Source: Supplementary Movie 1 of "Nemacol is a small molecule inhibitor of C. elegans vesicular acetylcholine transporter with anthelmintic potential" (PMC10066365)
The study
The authors place the nematode Caenorhabditis elegans on agar containing small molecules from a chemical screen and score how the animals move, before and after a light touch on the head with a platinum wire. They also use mutants, binding assays and parasitic nematodes to study one family of compounds.

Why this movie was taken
It is the solvent-only control for the movies of drug-treated worms. One wild-type young adult is on agar medium with 1% DMSO and no test compound, with a lawn of OP50 E. coli as food. It had been on this medium for 80 min before filming. The animal is touched on the head with a platinum wire during the movie. Single grey-scale view through a microscope; no fluorescent marker or colour code. Scale bar 100 µm. No clock is printed and the frame interval is not stated; many frames are repeats (about 420 distinct of 1989).

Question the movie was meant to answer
How does an untreated worm behave on this medium before the head touch, and how does it respond to it?

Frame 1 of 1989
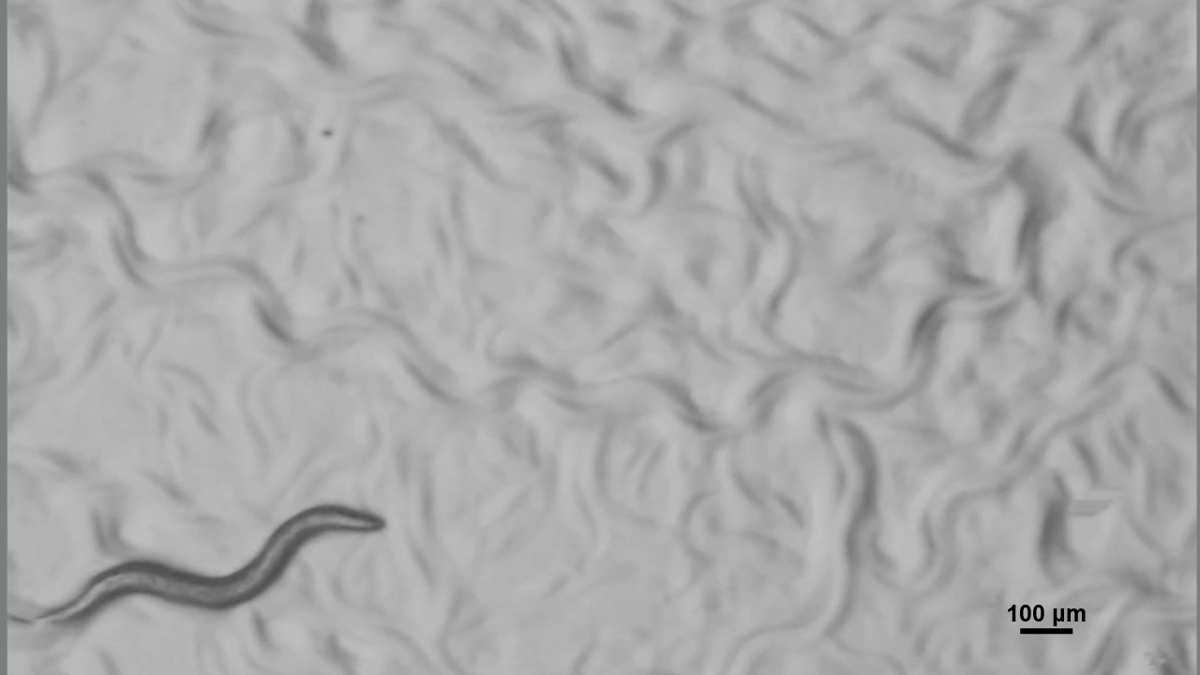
The system is a sensorimotor circuit moving a hydrostatic body. In *C. elegans*, cholinergic motor neurons contract body-wall muscle on one side while GABAergic neurons relax the opposite side. Because the pressurised, cuticle-covered body cannot easily shorten, this alternation bends it dorsoventrally, and the animal crawls on its side. Bends passing from head to tail drive it forward; reversing the wave drives it backward. From other work, B-type motor neurons under AVB and PVC serve forward movement, and A-type under AVA, AVD and AVE serve reversal. The wire will probe this switch: gentle anterior touch opens MEC-4 channels in the ALM and AVM touch neurons, while nose touch also recruits ASH, FLP and OLQ, and both normally trigger backing.

Here the worm holds a smooth S-shaped posture, its blunt head leading away from a finely tapered tail, with alternating bends of similar depth. Dorsal and ventral muscles therefore hold opposing contractions along the body, with no sign of the straight, limp or tightly coiled posture of gross paralysis. Sinuous grooves in the lawn record earlier crawling, by this worm or others. The posture suits forward crawling, probably, but one frame cannot show direction, speed or whether it is moving. No wire is present, so this is the pre-touch baseline.

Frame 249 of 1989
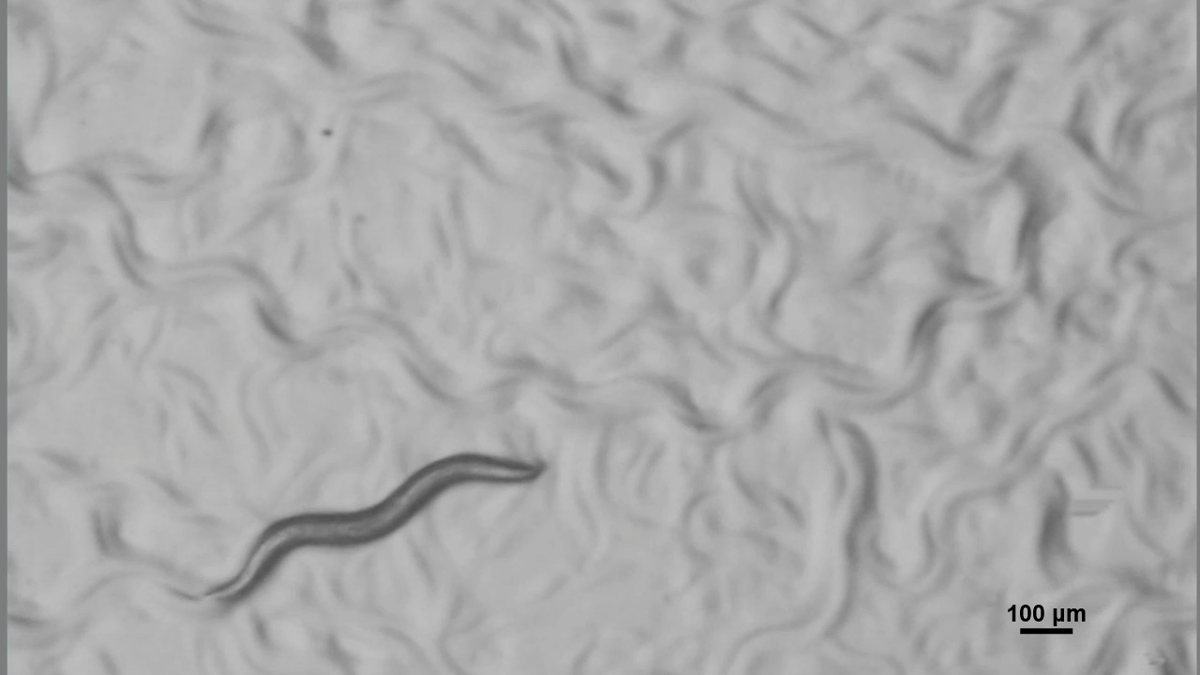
The worm is crawling forward without pause, so its forward circuit and body-wall muscle are working after 80 min on solvent. The head bends to one side, swings back and bends to the other, setting up each new bend, and the rest of the body follows that path. The trough first held at mid-body ends up at the tail while barely moving over the agar: the contraction wave runs tailward along the body about as fast as the animal advances, with little slip. By now the worm has moved about 300–350 µm, a little under half its length, and regained nearly its starting posture, so this is roughly one undulation cycle.

In other work, head motor neurons such as SMD and RMD drive these swings, and B-type neurons sense the bend ahead and pass it back; that probably applies here. This confirms the forward crawling inferred earlier. No reversal or wire contact appears, and speed cannot be given without a frame interval.

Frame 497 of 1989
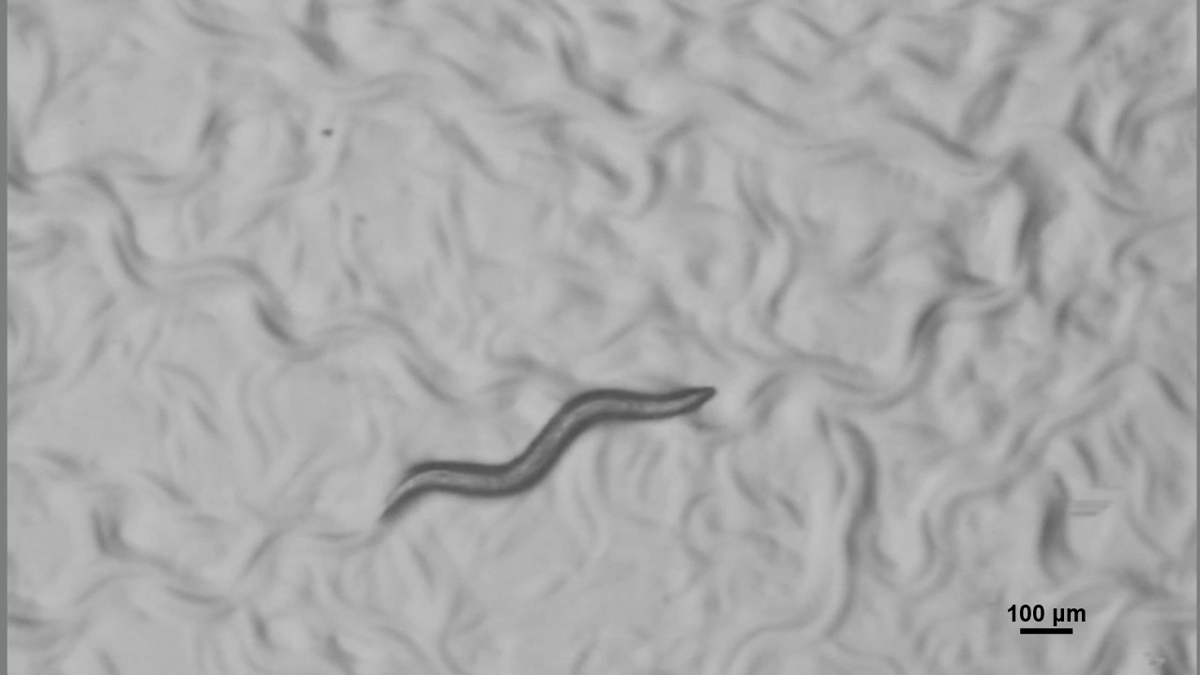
The worm completes another forward undulation cycle, so its motor rhythm is repeating steadily. The head swings to one side, extends, curls over to the other and straightens again, while head and tail each advance about 360 µm, much as in the previous cycle. The crest just behind the head at the start ends up close to the tail, having moved less than 100 µm backward over the agar. That refines the earlier note: the body slips somewhat, but most of the wave still becomes forward thrust, and bend depth is kept from front to rear.

The heading hardly changes, and the worm does not pause or reverse, even as its nose swings close to an old lawn groove. The AVB/B-type forward state therefore probably dominates over AVA-driven backing. Such persistent crawling on food resembles the "roaming" state known from other work, although two cycles are too few to assign it. The wire is still absent, leaving a regular baseline for the touch response.

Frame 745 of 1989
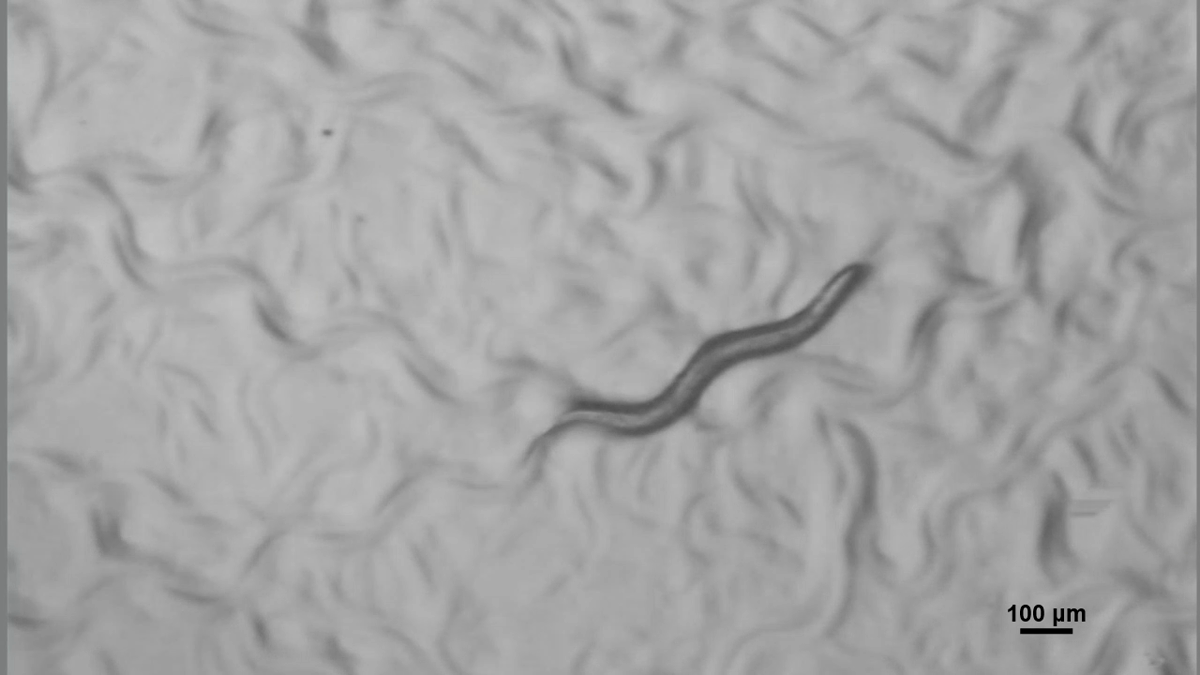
The worm keeps crawling forward, but now steers gently: the head bends more strongly to one side than the other, and the whole body takes the new course. The nose first hooks sharply to that side, the neck follows, the opposite swing is milder, and a second hook to the favoured side comes next. The head-to-tail axis turns by about 10° while the head advances about 370 µm, through roughly one and a half swings.

The bend founded by the first hook travels back along the body yet slips only about 50 µm over the agar, so the wave still becomes mostly thrust.

In other work, unequal drive to dorsal and ventral neck muscles, through neurons such as SMD and SMB, curves the path without interrupting forward drive; that is the likely cause here, though an old groove could also have deflected the nose. No reversal or wire contact occurs, so this counts as spontaneous steering within the baseline.

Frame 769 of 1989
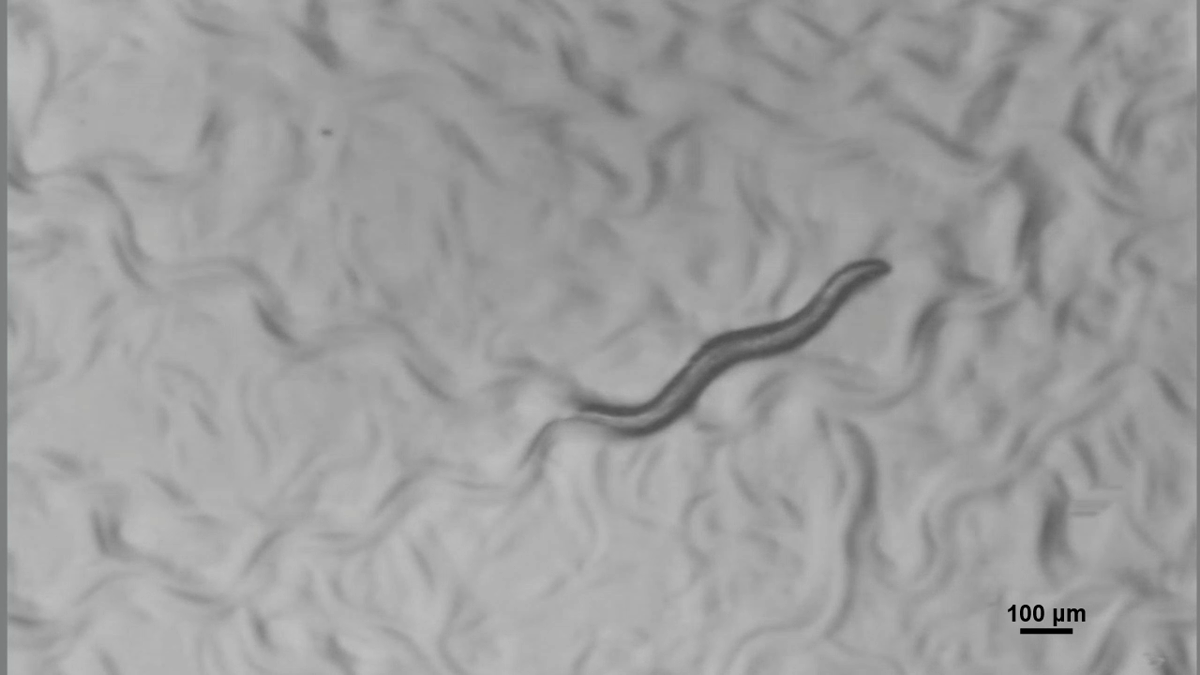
The worm is still crawling forward and is starting its next head swing, so its locomotor state has not changed. The nose advances about 45 µm, roughly an eighth of an undulation cycle, and curls away from the bend just formed in the neck. The muscles on the opposite side of the head are therefore probably taking over, ending the hook seen at the last note.

Behind the head, the mid-body crest and the trough nearer the tail hardly shift over the agar as the body slides through them, which again indicates little slip. The change is gradual, with no jerk, pause or backing.

The lawn dims diffusely and unevenly, perhaps from the wire or a hand held out of focus, but no wire is recognisable and nothing touches the animal. If the wire is approaching, the worm shows no visible reaction yet, so this remains pre-touch baseline.

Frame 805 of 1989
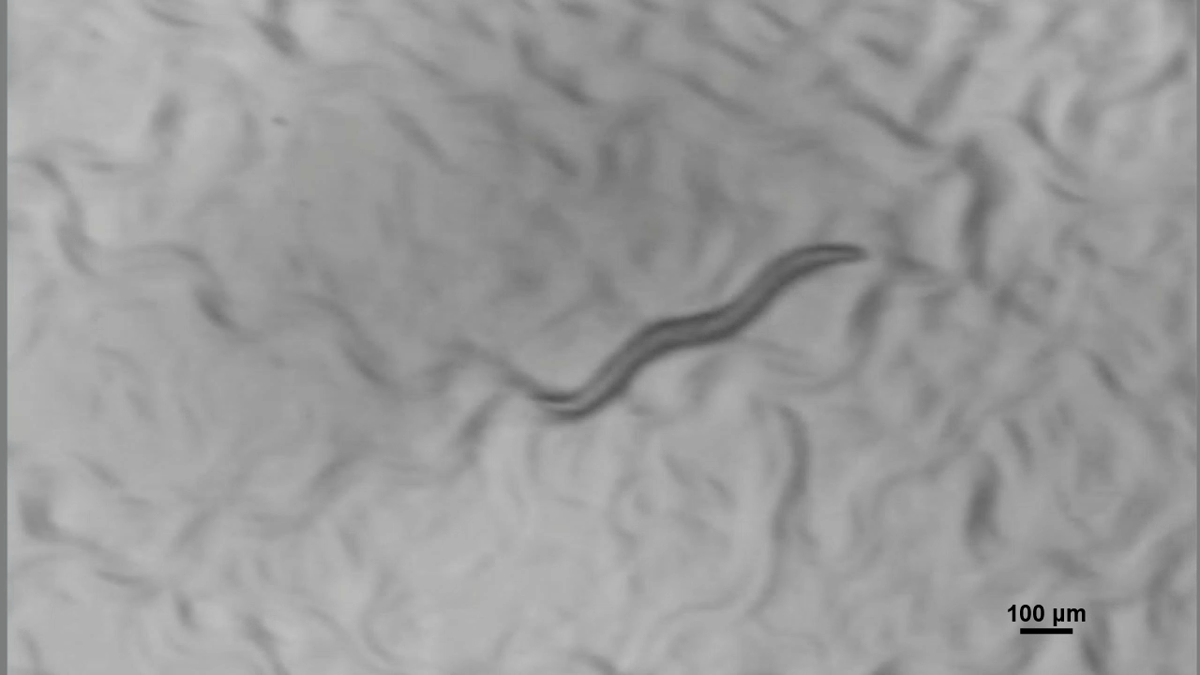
The worm is still crawling forward and continuing its head swing, so its forward motor state persists. The nose advances roughly 60–70 µm over the agar, close to its earlier pace. The tight curl at its tip opens into a longer, gentler arch as the head extends, so the new bend is probably passing from the head into the neck. The mid-body crest stays almost fixed relative to nearby lawn grooves while the body slides through it, again showing little slip.

The worm's apparent step backward at the end is not a reversal: the grooves shift with it and the focus softens, so the plate or view moved. Together with the broadening shadow, this probably marks the experimenter bringing in the wire, though none is recognisable.

In other work, plate vibration alone can trigger backing through the touch neurons. None is visible here, but the shift comes too late in this interval to exclude a delayed response.

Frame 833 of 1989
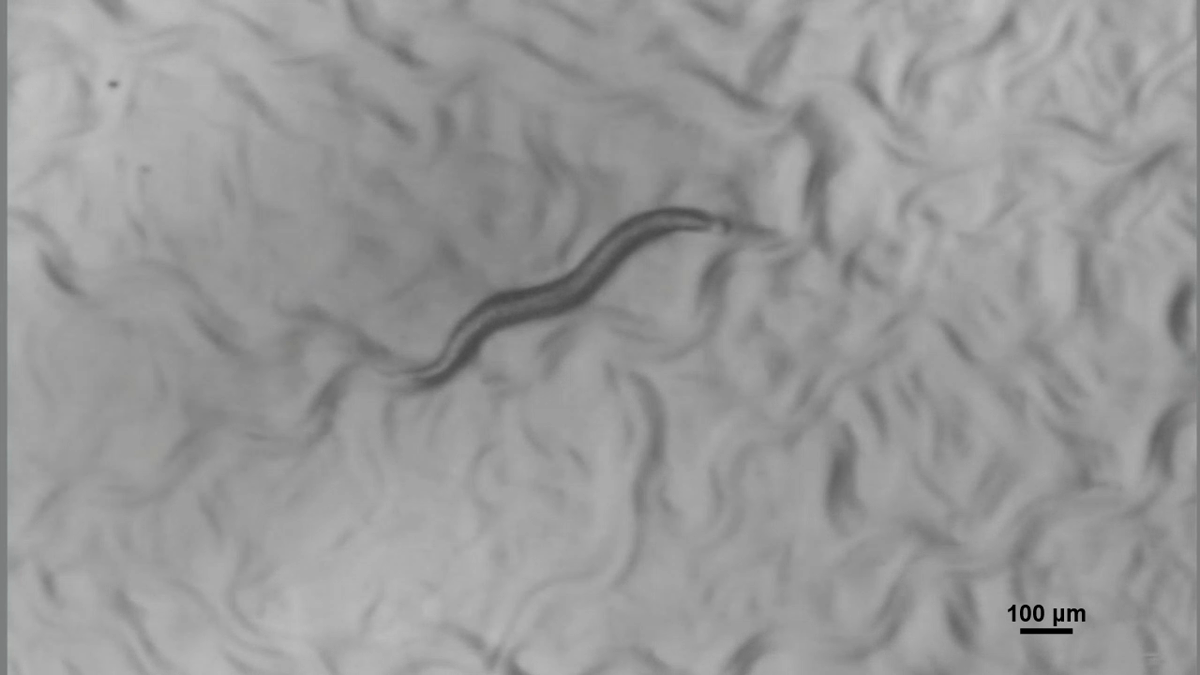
The worm keeps crawling forward while the plate or view is moved, so its forward motor state is not interrupted. Once the lawn grooves hold still enough to serve as a reference, texture inside the body slides along the worm's path at about 1.4 µm per frame, the rate seen in undisturbed crawling, and the tail draws roughly 25 µm along its track. The nose alone seems to stand still for much of this stretch. It is entering an old groove while the focus changes, and its tip then reappears some 35 µm farther on, so the halt is probably in the image rather than in the crawl.

The mid-body crest and rear trough keep their place on the agar while the body slides through them, and the arch behind the head deepens as the head swing continues. In other work, vibration of the plate can slow or reverse worms through the touch neurons; no such response is visible here, so the disturbance was probably too weak to switch command. The small mark at the nose tip appears with the refocusing and is probably the nose itself. Contact by the wire is not established.

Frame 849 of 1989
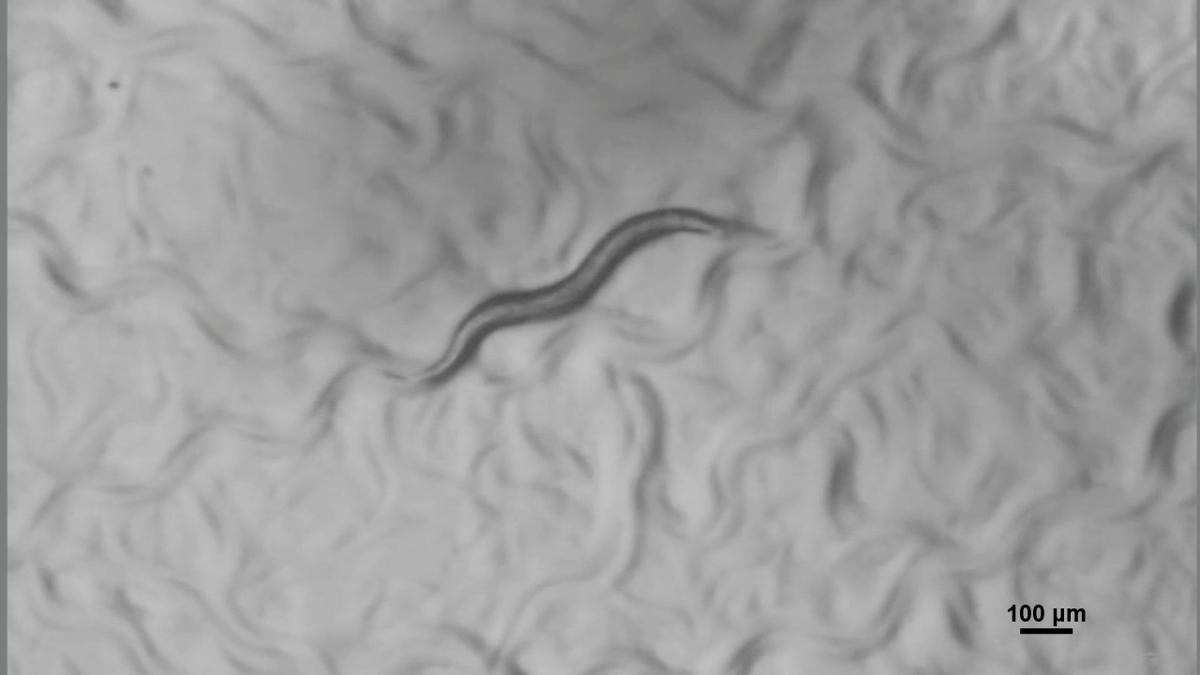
The worm crawls on at its ordinary pace, so neither the plate movement nor the approaching shadow has disturbed its forward drive. Against the lawn grooves, which now hold still, the tail gains about 25–30 µm along its track and texture inside the body moves by a similar amount, matching undisturbed crawling. The nose shows only some 10 µm of visible gain, but its tip lies along an old groove that hides its outline, and the focus is still sharpening.

The bends keep their depth and nearly their place on the agar while the body slides through them. Body-wall muscle is therefore still passing its alternating contractions rearward, although the head has not yet swung to the other side.

The dark mark just ahead of the nose stays fixed to the agar, so it is a lawn groove rather than the wire. The diffuse shadow now lies nearer the anterior body, consistent with an out-of-focus wire approaching, but neither contact nor a touch response is visible.

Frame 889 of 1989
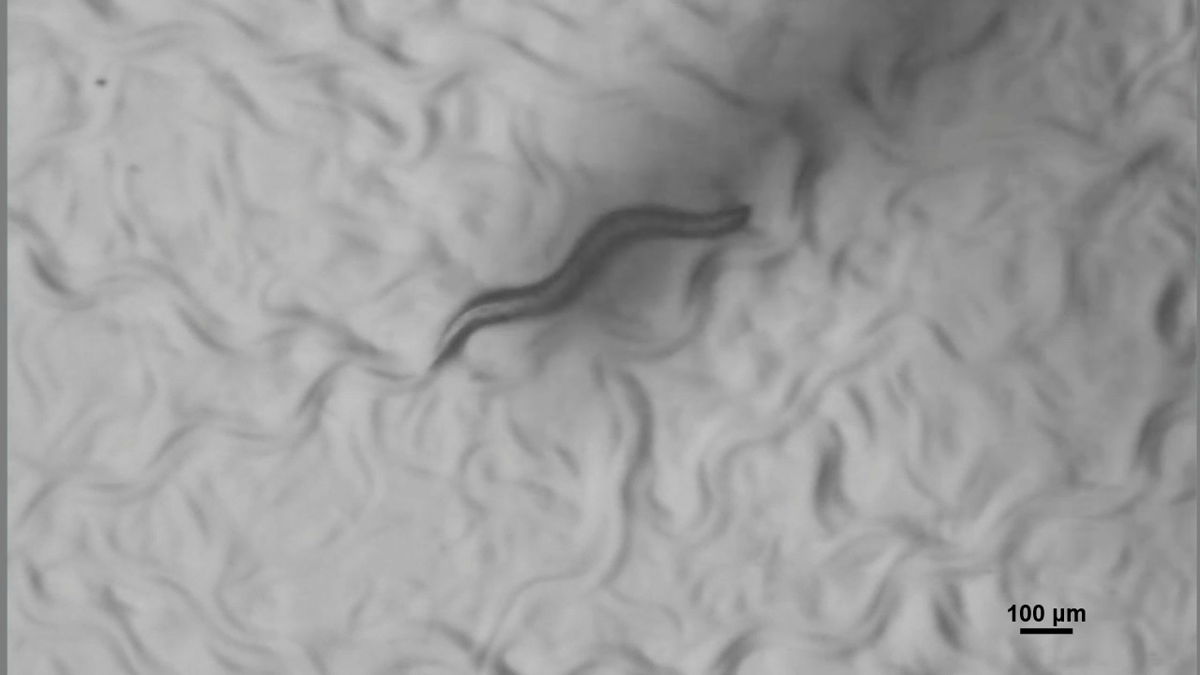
The worm keeps crawling forward and starts the next head swing, so its motor rhythm runs on unchanged beneath the wire's shadow. Against the lawn grooves, nose and tail each gain roughly 50–60 µm, close to the 60 µm expected from its earlier pace. The head straightens from its downward arch and the nose tips slightly the other way. Muscle on the opposite side of the head is therefore probably taking over, while the bend behind the neck keeps almost the same place on the agar as the body slides through it.

The shadow condenses into a broad dark band reaching across the front half of the animal. This is most likely the platinum wire, held above the focal plane. The body under it is not dented, pushed aside or pulled back, so contact is not established. The touch neurons have probably not yet had a stimulus strong enough to switch command from AVB to AVA, and the shadow itself provokes no visible change in pace.

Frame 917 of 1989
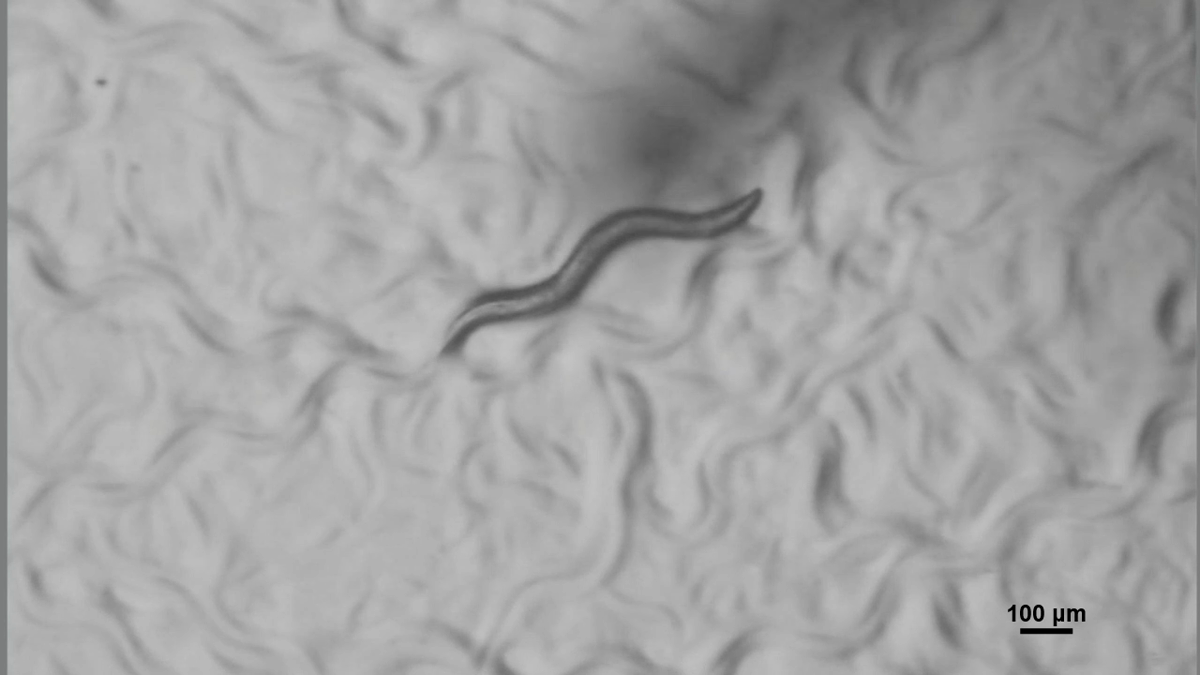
The worm continues forward at close to its earlier pace, so the forward circuit probably still holds command. Against the fixed lawn grooves the tail advances about 30 µm, where roughly 40 µm would be expected, and texture inside the body keeps to the ordinary rate. The nose moves about 40 µm, much of it sideways: first its tip turns toward the side where the wire is held, then the head extends along this new line, so head muscle on that side is probably contracting. The new bend deepens in the neck, while the mid-body crest stays nearly fixed on the agar as the body slides through it.

The wire's blurred shadow draws off the front half of the animal and gathers into a darker spot beside it, probably the wire tip moving while still above the focal plane. Nothing dents or shifts the body, and the head swing is smooth rather than a recoil. Turning toward the wire is most likely just the next phase of undulation, and a touch response is still not visible.

